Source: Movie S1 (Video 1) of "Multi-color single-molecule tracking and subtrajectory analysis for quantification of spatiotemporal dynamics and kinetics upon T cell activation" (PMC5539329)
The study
The authors image single molecules on the surface of living Jurkat cells (a human T cell line) and develop a tracking analysis to measure how CD3ε, a subunit of the T cell receptor (TCR) complex, and the phosphatase CD45 behave in relation to TCR microclusters.

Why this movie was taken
It is the basic three-color recording. Cells stably expressing CD3ζ-EGFP (green, marker for the TCR) sit on a glass-supported planar lipid bilayer carrying anti-CD3ε antibody, which holds and activates them. Single CD3ε molecules are labeled with antibody-Qdot 655 (red) and single CD45 molecules with antibody-Qdot 585 (blue). TIRF microscopy, one 488-nm laser, three cameras, 37 °C. Single merged panel, 200 frames; imaging was at 30 Hz (33.33 ms per frame), so about 6.7 s if every frame is included. Cells were allowed to attach for 2 min before imaging. No clock or scale bar in the frames.

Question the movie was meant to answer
How do individual CD3ε and CD45 molecules behave over time on the surface of an activated T cell on a bilayer, and where are they relative to the CD3ζ-EGFP signal?

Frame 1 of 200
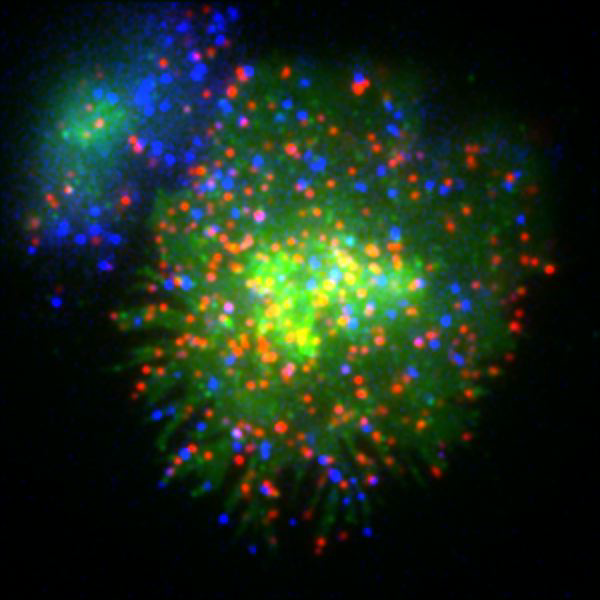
This Jurkat T cell is pressed against a bilayer whose anti-CD3ε antibody stands in for antigen. In T cells generally, engaged TCRs gather into microclusters, Lck phosphorylates the CD3 and ζ tails, and actin flow followed by dynein carries the clusters toward the contact centre (PMC4923147). CD45 has a dual role, keeping Lck active but also dephosphorylating the receptor tails, so how often it enters TCR-rich membrane matters for signalling. Labelling a subset of CD3ε and CD45 molecules with Qdots lets their individual motions be compared against the whole CD3ζ-EGFP pool.

After at least two minutes of attachment, the main cell has already spread broadly, and thin CD3ζ-bearing processes radiate from part of its margin, probably filopodia or retraction fibres. CD3ζ is concentrated in an irregular central patch, consistent with receptors having been gathered inward, though vesicles just above the membrane could contribute. It also forms many small puncta across the rest of the contact, probably TCR microclusters. Many CD3ε molecules lie in the patch, but others are scattered out to the edge. CD45 is spread across the contact and along the processes, with some molecules over the patch, so any exclusion is incomplete at this resolution. The neighbouring cell's hazier signal suggests looser or partial contact. Mobility cannot be judged from a single frame.

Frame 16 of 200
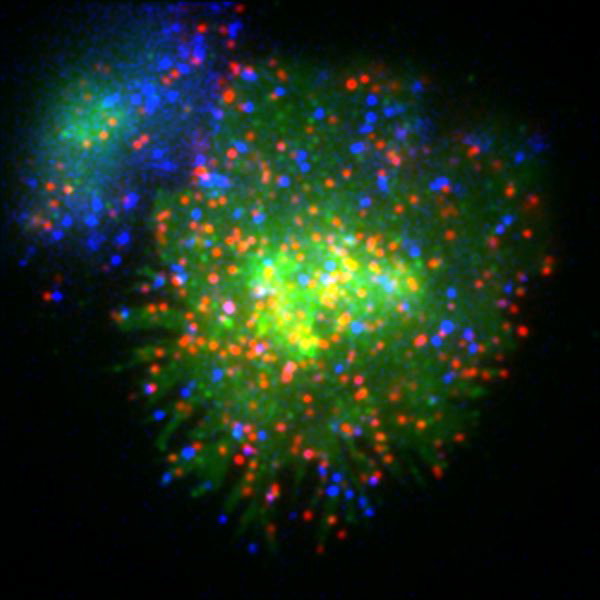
Over this half second the labelled molecules rearrange in the membrane, CD45 faster than CD3ε. CD3ζ is shown as one unchanging still image, so it maps where receptor is concentrated but cannot report whether the patch, its puncta or the margin moves. Many CD45 molecules, especially across the upper contact, occupy new positions, as expected for lateral diffusion. CD3ε splits by region: in the patch and the lower contact many molecules barely move, probably held by bilayer antibody or cortical actin, whereas in the upper contact more of them shift. Neither protein is uniform: a few CD45 molecules near the process tips also stay put.

CD45 still appears over the CD3ζ patch, supporting incomplete exclusion. Near the upper margin, a CD45 signal overlaps a CD3ε pair for several frames, then is gone as two CD3ε molecules lie apart. That fits a passing encounter, but overlap below the resolution limit does not prove binding, and Qdot blinking could mimic departure.

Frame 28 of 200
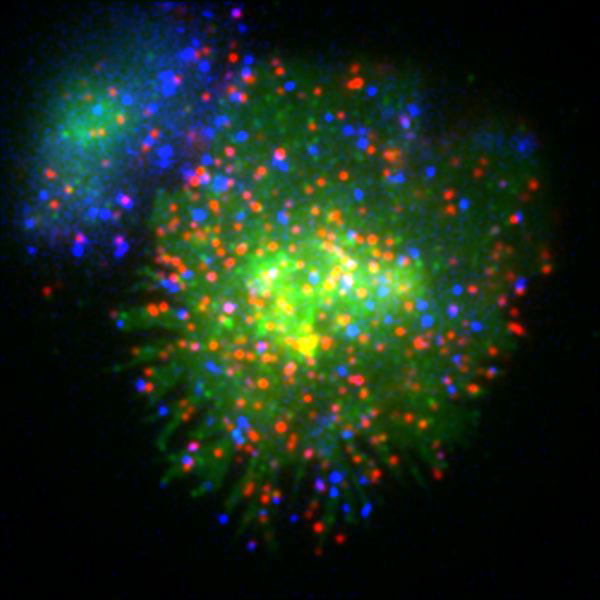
Over this 0.4 s, both receptor and phosphatase show a mix of restrained and freer motion. The CD3ε pair at the upper margin merges into one signal, then resolves partly again, so these molecules probably share a small confinement zone, perhaps bounded by cortical actin; this refines the earlier note, where they seemed to part. Many CD45 molecules elsewhere in the upper contact take new positions, but several in or beside the patch shift only slightly, so CD45 can linger near receptors.

Just beside the patch, CD3ε and CD45 signals coincide and stay put throughout, unlike the earlier brief encounter. Shared confinement or aggregated labels could explain this; general spectral bleed-through is less likely, because other bright, fixed CD45 signals have no matching CD3ε signal. At the neighbouring cell's lower edge, CD3ε appears over CD45 and persists for several frames. Arrival by diffusion, edge membrane nearing the bilayer or Qdot blinking could each account for it: one isolated CD3ε signal beyond the cells vanishes and returns in almost the same place.

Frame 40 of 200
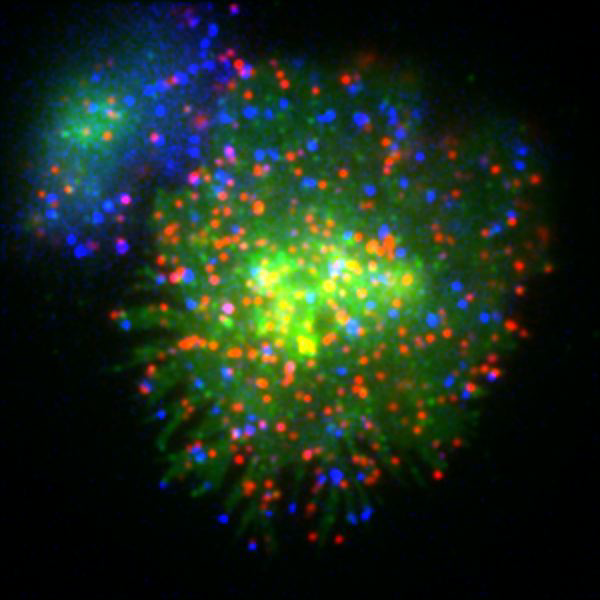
CD45 keeps exploring the upper contact while other molecules of the same protein stay held, so its mobility depends on location or on individual tethering. Over this 0.4 s, many upper CD45 molecules take new positions, but those at the lower process tips and one on the patch's lower flank hardly move. Narrow processes may restrict diffusion, and contact with the bilayer or cortex could also hold molecules.

At the upper margin, a CD45 signal again overlaps the CD3ε pair, then remains beside it. A repeat visit favours a shared confinement zone over a single chance crossing, though it need not be the same CD45 molecule. The coincident pair beside the patch remains fixed, which extends its lifetime without proving binding.

Over the CD3ζ patch, a short line of CD3ε signal breaks up into separate spots. This probably reflects molecules rearranging, or a membrane tubule shifting; the still CD3ζ image cannot show whether the underlying receptor pool changed too.

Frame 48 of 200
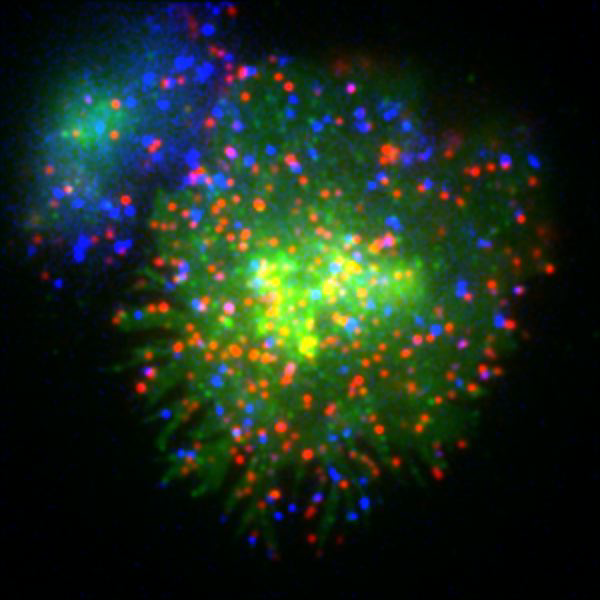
CD3ε held at the neighbouring cell's lower edge releases its overlap with CD45. The two signals coincide at first, then CD45 appears a short distance away while CD3ε stays in place. A tethered receptor passed by a more mobile phosphatase would explain this, though another CD45 lighting up nearby as the first blinked off would look the same. The pair beside the main cell's patch still coincides without moving, so overlaps differ in lifetime.

In the upper contact, a string of CD3ε molecules draws into a compact group within about 0.3 s, while another CD3ε row below and to the left of the patch spreads into separate spots. With changes in both directions, this looks more like jostling within small membrane domains than microcluster assembly, although the still CD3ζ image cannot test that. Some CD45 molecules over the patch barely move, so CD45 can persist there as well as cross.

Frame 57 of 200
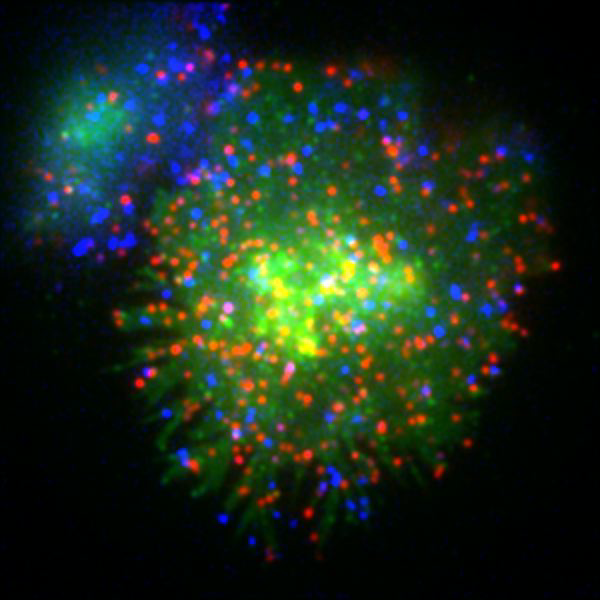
CD3ε can stay anchored while CD45 comes and goes beside it. In the upper-left contact, a CD3ε molecule starts out overlapped by CD45. Within about 0.2 s the CD45 signal lies alongside it, and it remains close afterward while the receptor hardly moves. Antibody on the bilayer or cortical actin probably holds the receptor, leaving CD45 freer to diffuse, although one CD45 label blinking off as another lights up is still possible. The coincident pair beside the patch stays fixed, as does a second close pairing just below the patch, so contacts keep showing very different lifetimes.

The compact CD3ε group in the upper contact loosens late in the interval, with CD45 signal now at its border. Its reversal supports the earlier reading of jostling within small domains rather than stable microcluster assembly. On the patch's upper flank, CD3ε forms a short, dense string as an overlapping CD45 molecule moves off it, and CD45 then waits close beside the string instead of leaving. That could be local exclusion over a very short distance, but chance rearrangement is equally plausible.

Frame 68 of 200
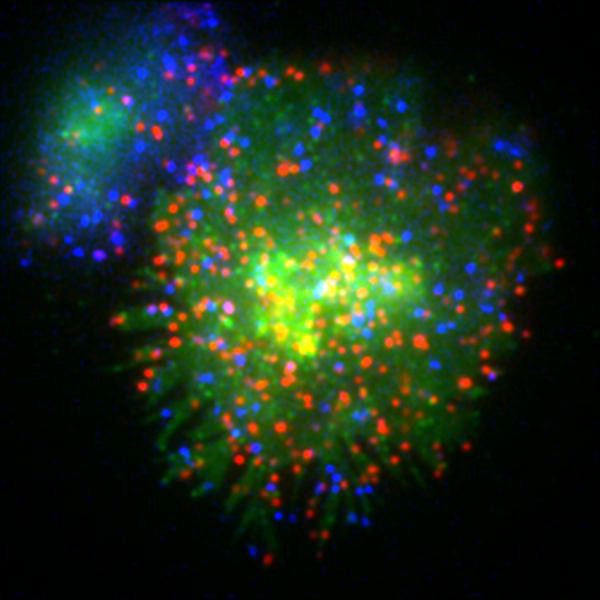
CD3ε keeps regrouping within small membrane areas while CD45 passes through. On the patch's upper flank, the short CD3ε string contracts within about 0.1 s into one compact group, which holds for roughly 0.2 s and only begins to loosen at the end of this 0.37 s. CD45 stays just outside it throughout. The group therefore outlasts many of the other encounters, and CD45 remaining beside it keeps local exclusion possible without proving it; the still CD3ζ image cannot show whether a microcluster formed.

In the upper contact, another CD3ε group persists as CD45 overlaps it for several frames, then the two signals lie side by side while the receptors look compact again. This resembles the earlier visits, though neither repeat entry by one CD45 molecule nor binding is shown.

At the neighbouring cell's lower edge, CD3ε stays in place while the CD45 signals below it bunch briefly and spread again, supporting a tethered receptor among freer phosphatases. The coincident pair beside the main patch remains fixed. CD45 also persists over the patch, so receptor-rich membrane still does not fully exclude it.

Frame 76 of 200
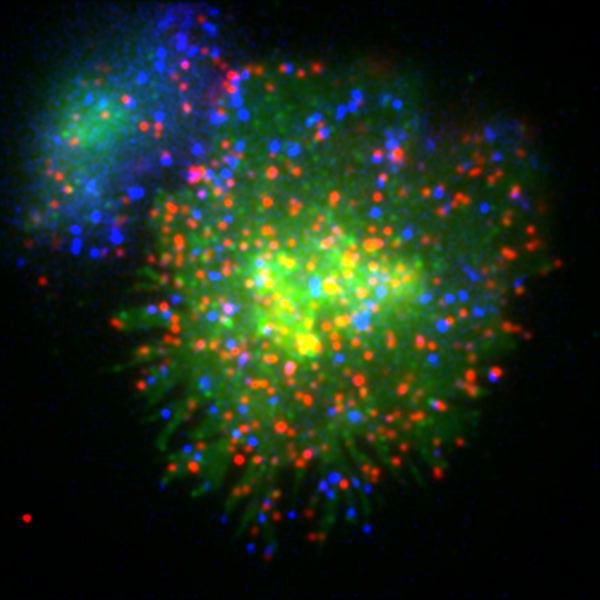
CD3ε changes neighbours within a fraction of a second, loosening in one place and gathering in another. In the upper contact, the CD3ε group that CD45 has just visited resolves into two molecules that draw apart and stay separate for the rest of this 0.27 s. This weakens the case for a lasting confinement zone there. They probably diffused out of a shared area, or were never linked. On the patch's upper flank, the compact CD3ε group likewise loosens into separate spots before some draw together again.

At the border with the neighbouring cell, a loose CD3ε string condenses within about 0.1 s into a compact group that overlaps CD45 and holds to the end. Overlapping membranes there could crowd molecules, so this alone is not evidence of a new microcluster.

On the CD3ζ patch, overlapping CD3ε and CD45 signals resolve side by side, and CD45 remains over the patch. CD45 has therefore shifted locally rather than been expelled. The coincident pair beside the patch still holds.

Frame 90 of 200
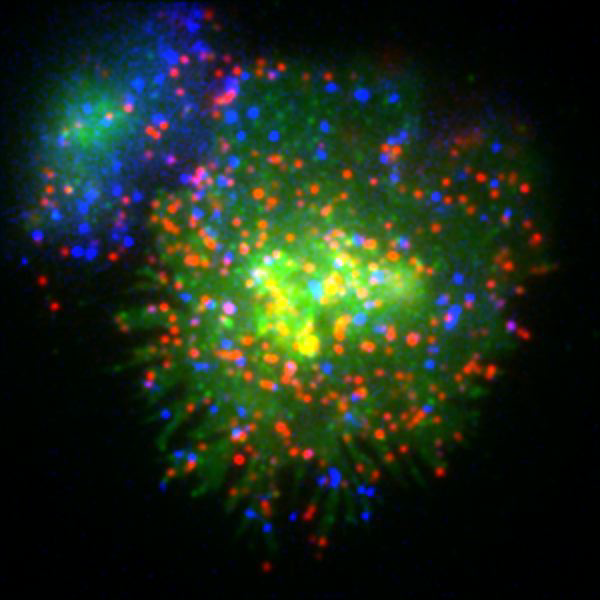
CD3ε and CD45 keep mixing and separating where the two cells meet over this roughly 0.47 s. The compact CD3ε group noted at that border loosens within about 0.2 s, then partly regathers with CD45 overlapping it. Its earlier persistence therefore did not mark a stable assembly. Higher along the border, the two signals overlap for about 0.2 s before CD3ε appears just below CD45. Stacked or folded membranes there could produce overlap without binding.

Within the neighbouring cell, a CD3ε pair stays close as CD45 briefly coincides with one member, again suggesting restrained receptors visited by a freer phosphatase. The pair beside the main patch remains fixed, and CD45 persists over the patch.

Beyond the cells, one CD3ε label disappears and another appears and stays put. Blinking or label exchange with the solution could explain this, so brief losses elsewhere need not mean diffusion.

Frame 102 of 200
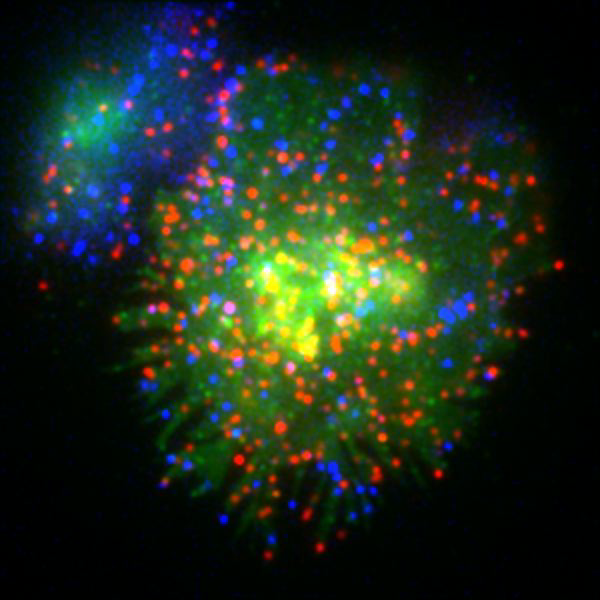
CD45 can move into register with receptor inside TCR-rich membrane, not just linger there. On the CD3ζ patch, a CD45 signal starts beside a CD3ε signal, comes to overlap it within about 0.2 s and stays there for the remaining 0.2 s. The overlap puts the phosphatase close enough that it might reach receptor tails, but does not show binding or dephosphorylation; a membrane fold or label blinking could also explain it.

CD45 also gathers where receptor is sparse. Toward the contact's edge on the far side from the neighbour, several CD45 molecules crowd into a small group still present at the end, perhaps corralled by cortical actin.

Along the cell border, CD3ε and CD45 string out into a mixed line lasting about 0.2 s, probably following the edges of the two membranes. Between border and patch, CD3ε spots merge into one compact signal that persists; with CD3ζ shown as a still image, its growth into a microcluster cannot be tested. The fixed coincident pair still holds.

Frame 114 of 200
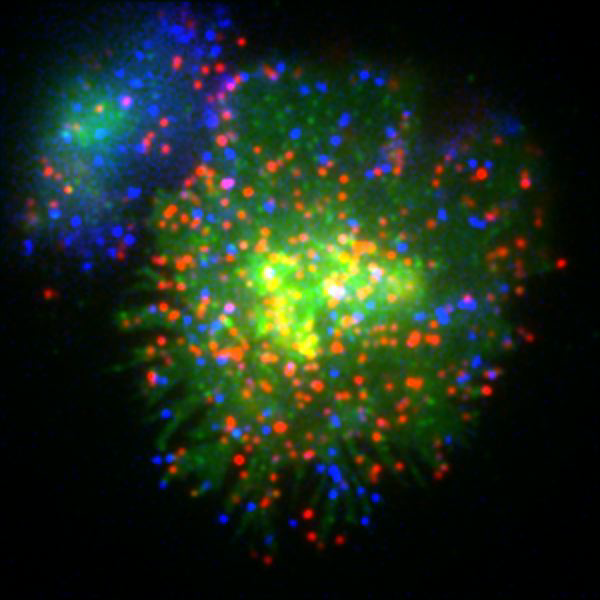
CD45 crowding toward the contact edge persists as an area while its members rearrange. The compact group on the side away from the neighbour loosens within about 0.2 s into a row of separate molecules, and a CD3ε signal then overlaps one of them through the end. CD45 signal across that small area does not fall as the group opens out, so any actin corral there is leaky inside but still slows the phosphatase, and CD45-rich membrane does not shut receptor out.

Near the cell border, CD3ε and CD45 signals that began as a loose stack resolve into one coincident spot that hardly moves for the last 0.2 s. Shared confinement or stacked membranes could explain this without binding. The compact CD3ε signal between border and patch separates again, so it was a transient encounter.

Over the CD3ζ patch, CD45 and CD3ε still overlap, extending that association. The fixed pair beside the patch keeps its position with both labels lit, so it shows neither departure nor blinking.

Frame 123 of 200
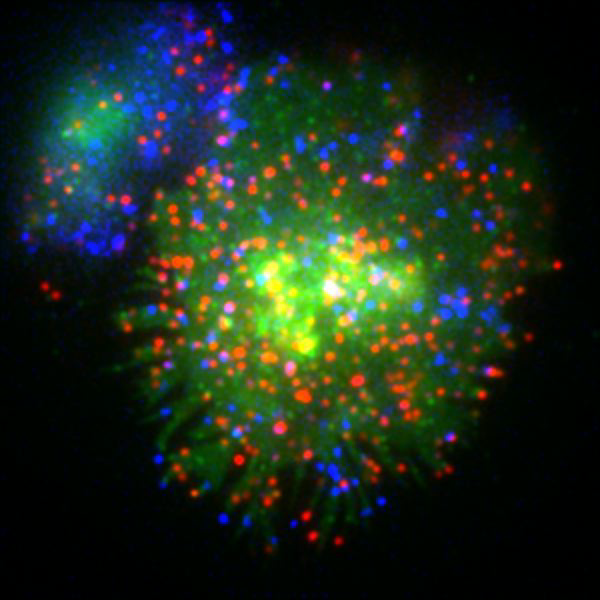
CD45 gathers along the neighbouring cell's lower edge, where scattered molecules draw into a dense chain within about 0.2 s and remain crowded. Diffusing phosphatases may be accumulating where membrane folds or cortical actin slow them, but edge membrane settling toward the bilayer could also bring more labels into the TIRF field. Just beside this group, the CD3ε molecule that has stayed anchored there overlaps CD45 for a little over 0.1 s, then the two appear side by side, another encounter too brief to imply stable association.

On the main cell's far side, the CD45 row bunches again, with CD3ε signal among it. The area therefore keeps holding CD45 as its arrangement changes, though not necessarily the same molecules, and without excluding receptor.

On the CD3ζ patch's lobe toward the neighbour, an overlapping CD3ε–CD45 signal resolves into adjacent spots, while a bright overlap nearer the patch centre persists. The fixed pair beside the patch also remains, both labels steadily lit.

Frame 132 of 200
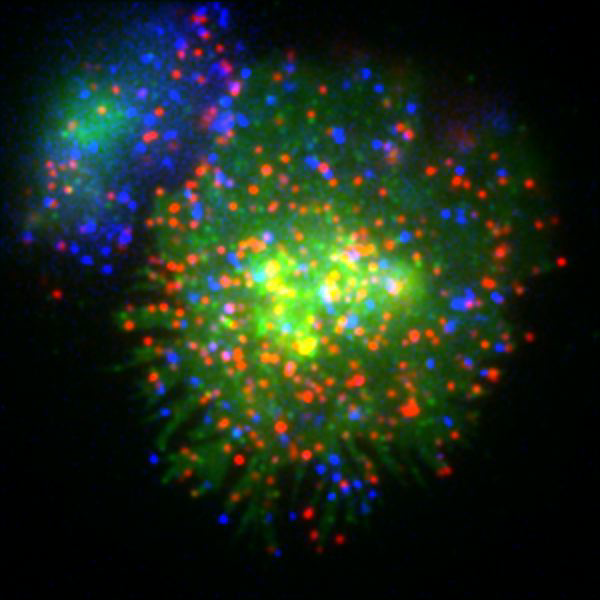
CD3ε and CD45 keep forming and leaving small crowds within about 0.3 s. Along the neighbouring cell's lower edge, the dense CD45 chain loosens, bunches again and ends as mostly separate molecules. This suggests leaky, shared confinement rather than a stable CD45 assembly. Higher up at the cell border, CD45 crowds together late in the interval beside CD3ε, perhaps where folded membranes slow both proteins.

Within the neighbouring cell, CD45 briefly coincides with one of two nearby CD3ε molecules, which then merge into one elongated signal that persists without CD45. In the main cell's lower contact, several CD3ε molecules converge into a bright compact group that holds to the end. Crowding on the bilayer antibody could do this, but with CD3ζ shown as a still image it cannot be called a new microcluster.

Near the patch centre, the long-lived bright overlap changes: CD45 signal remains while CD3ε appears just beside it. That favours separable neighbours over a stable complex, though blinking could contribute. The coincident pair beside the patch remains fixed.

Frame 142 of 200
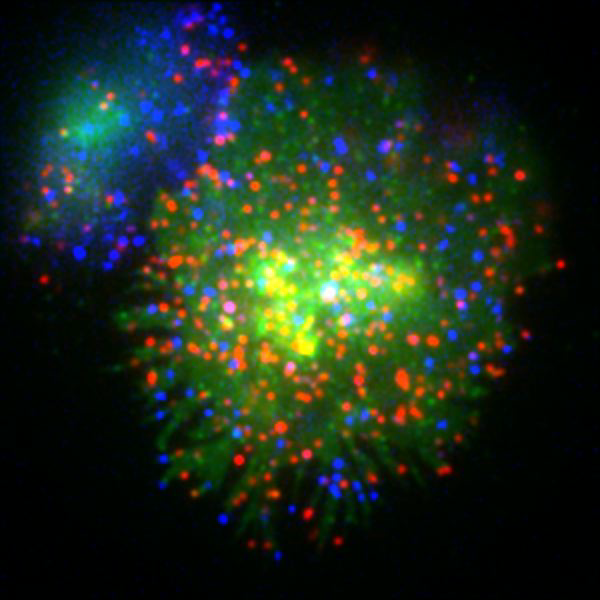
CD3ε and CD45 near the patch centre come back together after appearing side by side. Their bright overlap is clear again within about 0.2 s and lasts to the end of this 0.33 s. The last note's reading of separable neighbours still stands, but repeated overlap in one spot suggests both are kept in a common small area, perhaps by cortical actin or a membrane fold. Blinking could produce the same on-off pattern, and binding is not shown.

At the border between the cells, CD45 first spreads out, then crowds into a dense group about midway through, with CD3ε at its edges, and partly loosens by the end. Stacked membranes there probably slow both proteins repeatedly without holding them.

The compact CD3ε group in the lower contact breaks into two and then several spots, so it was not a lasting assembly. The CD45 crowd on the far side also opens out, though CD45 stays denser there than it was early in the movie, consistent with an area that slows the protein rather than a fixed complex. The fixed pair beside the patch holds.

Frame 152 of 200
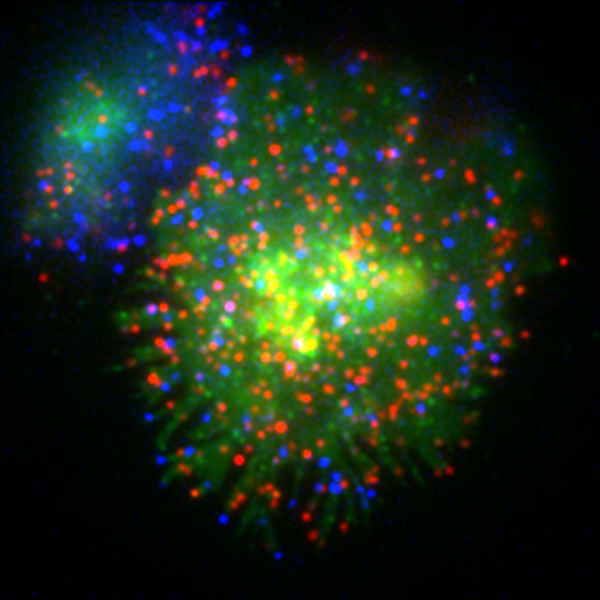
CD3ε and CD45 keep pairing and crowding locally, with some molecules held while others pass. On the main cell's margin facing the neighbour's lower edge, CD3ε molecules draw into a short dense row within about 0.2 s, and it remains to the end. Cortical actin or a membrane ridge may align them; the still CD3ζ image cannot show whether a microcluster formed. Just below, a stationary CD45 molecule regains an overlapping CD3ε signal early on. That CD3ε had been dark for only two frames and returns at the same spot, so its Qdot probably blinked; like the pair beside the patch, these two labels seem to be held together.

The crowd at the cell border stretches into a mixed chain, consistent with motion guided by the membrane edges.

On the CD3ζ patch's lobe away from the neighbour, distinct CD3ε spots fade into a diffuse signal late in the interval. Blinking or membrane lifting from the TIRF field could explain this better than rapid receptor dispersal. The bright central overlap and the fixed pair beside the patch persist.

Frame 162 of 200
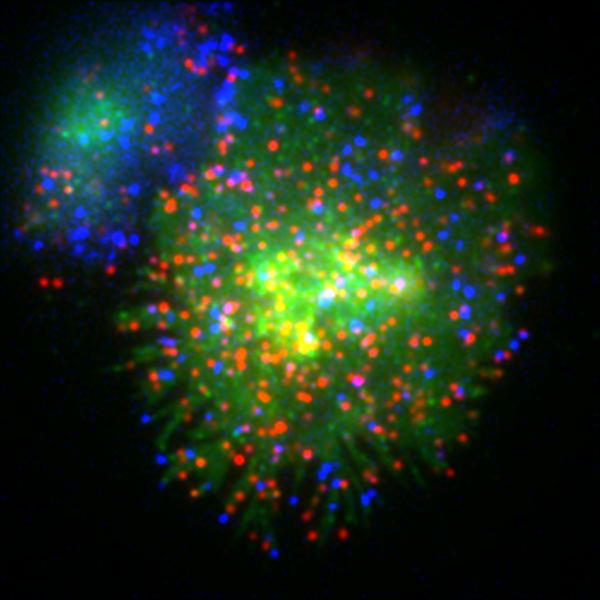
CD45 regathers along the border between the cells while nearby CD3ε groups dissolve, so crowding there is recurrent and does not involve both proteins equally. The mixed chain at the border is loose at first. After about 0.2 s, CD45 bunches and then draws out into a dense line, with CD3ε mainly at its ends. Membrane edges or folds probably slow the phosphatase, although edge membrane settling into the TIRF field could also reveal more labels.

The short CD3ε row on the margin facing the neighbour's lower edge breaks up within about 0.1 s and ends as scattered spots, so any alignment by actin or a ridge was brief. Between border and patch, CD45 and CD3ε come to overlap and stay close for the last 0.1 s, too short to imply binding.

On the CD3ζ patch's far lobe, bright CD3ε signal reappears and CD45 comes to overlap it at the end, supporting blinking or membrane height change over dispersal. The fixed pair beside the patch holds.

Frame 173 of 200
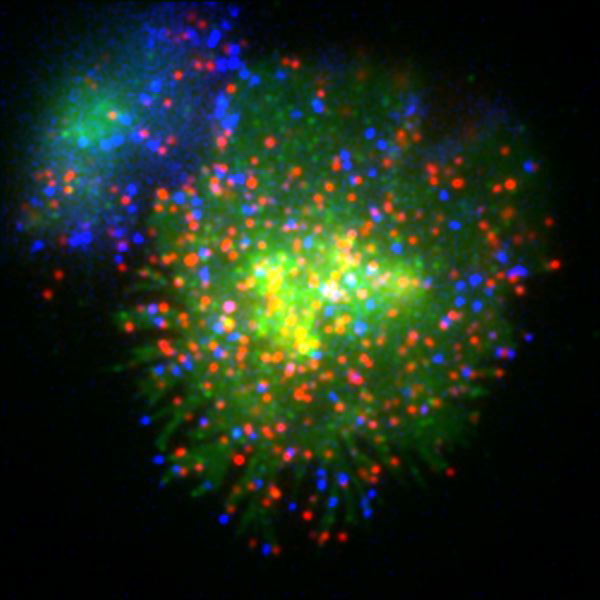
CD45 can stay crowded for longer than the earlier encounters implied. At the border between the cells, its dense line shifts in outline but persists through all of this 0.37 s, while a CD3ε molecule at its lower end hardly moves. This qualifies my view that the border only slows molecules briefly: a membrane edge or fold probably confines CD45 there, though individual molecules may be exchanging within the line.

Between the CD3ζ patch and the margin facing the neighbour, CD45 reaches a nearly stationary CD3ε group, overlaps it for about 0.1 s, then lies beside it. That again fits an anchored receptor visited by a freer phosphatase. Nearby, CD3ε briefly lines up into a diagonal row, bunches and scatters.

On the patch's far lobe, CD3ε signal remains but the overlapping CD45 signal is gone, through either departure or blinking. The central overlap thins to about half its CD45 signal early on and brightens again within about 0.2 s while CD3ε stays, so CD45 near anchored receptors is being exchanged or is blinking. The fixed pair beside the patch persists, so loss of CD45 is local rather than patch-wide exclusion.

